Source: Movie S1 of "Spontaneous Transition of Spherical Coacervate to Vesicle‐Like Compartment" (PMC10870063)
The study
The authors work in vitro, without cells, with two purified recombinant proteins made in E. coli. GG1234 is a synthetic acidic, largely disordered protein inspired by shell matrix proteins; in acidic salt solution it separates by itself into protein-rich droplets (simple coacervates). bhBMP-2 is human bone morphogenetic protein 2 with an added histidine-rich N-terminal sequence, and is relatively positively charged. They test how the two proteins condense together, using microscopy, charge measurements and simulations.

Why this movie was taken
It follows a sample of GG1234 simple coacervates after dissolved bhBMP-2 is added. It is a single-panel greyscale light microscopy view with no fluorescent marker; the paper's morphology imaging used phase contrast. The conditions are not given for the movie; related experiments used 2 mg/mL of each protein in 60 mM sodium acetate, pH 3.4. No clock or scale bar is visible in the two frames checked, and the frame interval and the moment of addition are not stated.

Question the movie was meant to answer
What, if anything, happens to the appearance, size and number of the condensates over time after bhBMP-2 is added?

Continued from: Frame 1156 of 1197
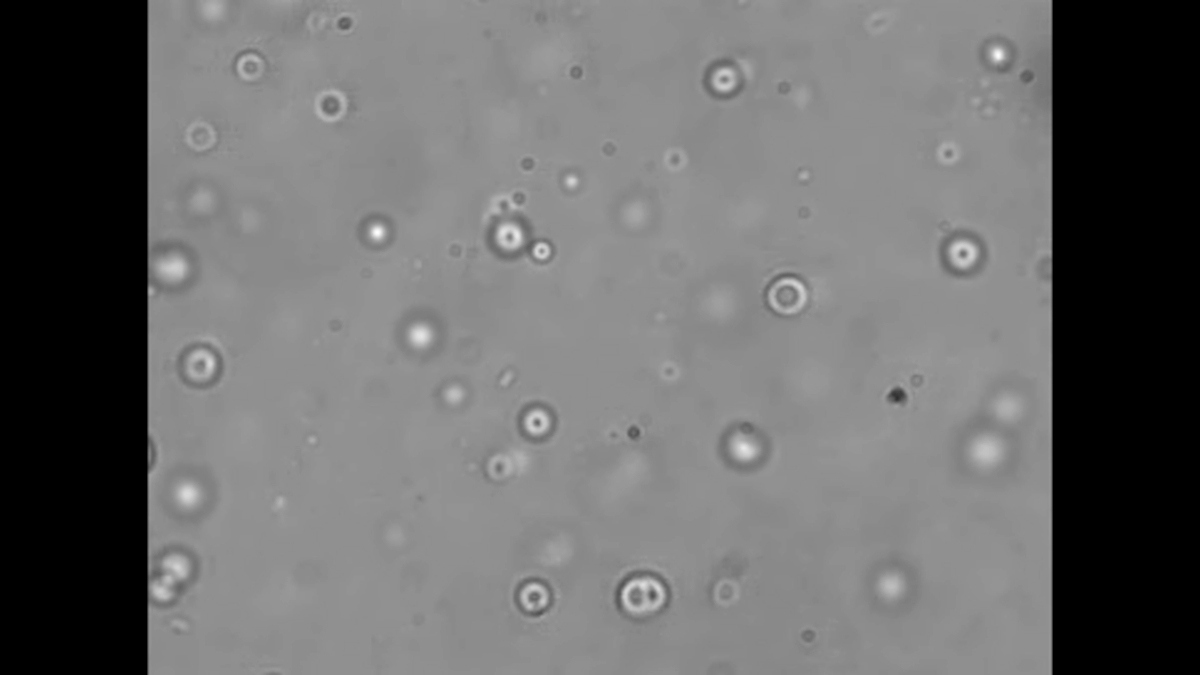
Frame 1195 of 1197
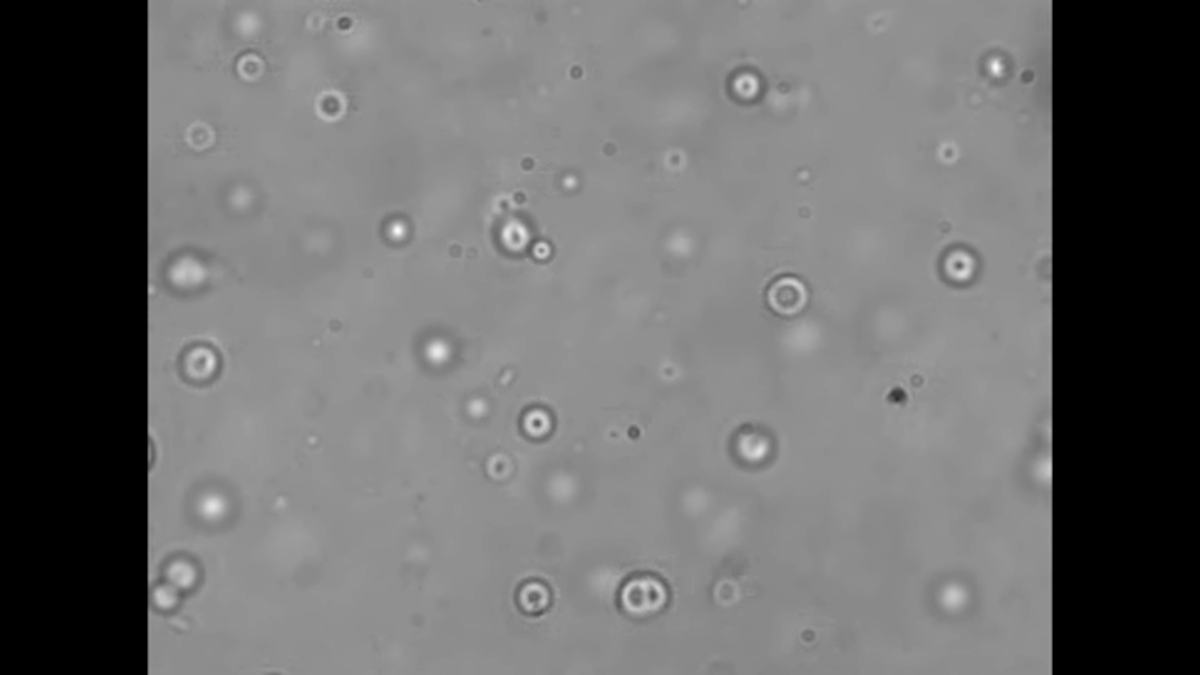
The condensates end the movie mostly as hollow, vesicle-like bodies: seventeen of eighteen well-focused droplets have a core darker than the surrounding solution inside a brighter shell. The large lower droplet still holds two dark compartments separated by a bright wall, and the stopped rings keep their cores. This interval itself adds little, since droplets at rest barely change in width or contrast; the clearest change is in the large droplet beside the central specks, whose dark core becomes more distinct as it creeps up to its stationary small neighbor. Both keep separate outlines, and the lower-left pair also stays distinct. Different depths, slow film drainage or surface charge could prevent fusion.

Broad, blurred droplets travel several times farther than most sharply rimmed ones, which fits flow slowing toward the glass. They still look bright and uniform, but defocus would hide a lumen, so they cannot be called solid. Two sharp droplets on the right move across the main drift, so the current is probably not uniform.

Over the whole movie, neither general dissolution nor wholesale clumping is evident. Droplets instead come to show hollow interiors, as a response to bhBMP-2 might produce, but proving its part would need labelling or an untreated control.

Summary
In acidic salt solution, GG1234 chains are expected to condense through weak, reversible contacts into protein-rich liquid droplets; bhBMP-2 could enter, coat, dissolve or reorganize them. Early frames (1 to 25) show mainly fixed specks, streaks that come and go, and unstable brightness. Rounded condensates appear by frame 28, different sets replace them by frames 32, 35 and 37, and from frame 37 individual droplets can be followed drifting at unequal speeds, probably at different depths. From about frame 103 to 406, droplets slow, sharpen and seem to settle; the first large ones look uniform inside, then flatten and fade near the glass. From about frame 406, and clearly by 556, droplets show dark cores inside bright shells. The large lower droplet gains a dark pocket near frame 593 and holds two compartments divided by a bright wall from about frame 727 to the end. By frame 1195 nearly every well-focused droplet looks hollow, while shells at the glass pale without clear narrowing. No completed fusion is clearly seen.

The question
Appearance changes most: uniform droplets give way to hollow, vesicle-like ones. Among the well-focused droplets checked, cores darker than the solution were found in 0 of 9 at frame 256, 4 of 9 at 556, 12 of 15 at 856 and 17 of 18 at 1195. Some of this could be settling into focus, but one stopped droplet turns dark-cored almost in place (frames 856 to 956), and another's core widens while it rests (frames 856 to 1156). Size shows no shrinkage; several stopped droplets widen slightly, through swelling, spreading or focus. The visible number rises, but inflow and settling could explain that. Neither complete dissolution nor wholesale clumping is seen. The timing is consistent with a response to added bhBMP-2, but the movie does not prove that cause, because the addition time, an untreated control and a bhBMP-2 label are missing.

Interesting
First, droplets become hollow while keeping a bright shell (frames 406 to 1195). bhBMP-2 binding at the surface and penetrating slowly, as the study's companion simulation shows, could redistribute GG1234 toward the shell and leave a dilute lumen; hollow condensates also form when RNA is added to another charged protein pair (PMC8894376). I am fairly sure of the hollow appearance, unsure of the mechanism. Confocal stacks with both proteins labelled, with and without bhBMP-2, would test it.

Second, the large lower droplet holds two pockets separated by a persistent wall (about frames 727 to 1195). Lensing should not give two off-center pockets, so separate lumens, or an earlier merger of hollow droplets, are likelier. Confidence is moderate; tracking labelled droplets in three dimensions from the moment of addition would decide.

Third, early settled droplets fade with uniform interiors (frames 256 to 556), whereas later ones leave rings with dark cores. The early ones may have wetted the glass before enough bhBMP-2 reached them. Confidence is low; passivated glass and timed addition would separate wetting from hollowing.

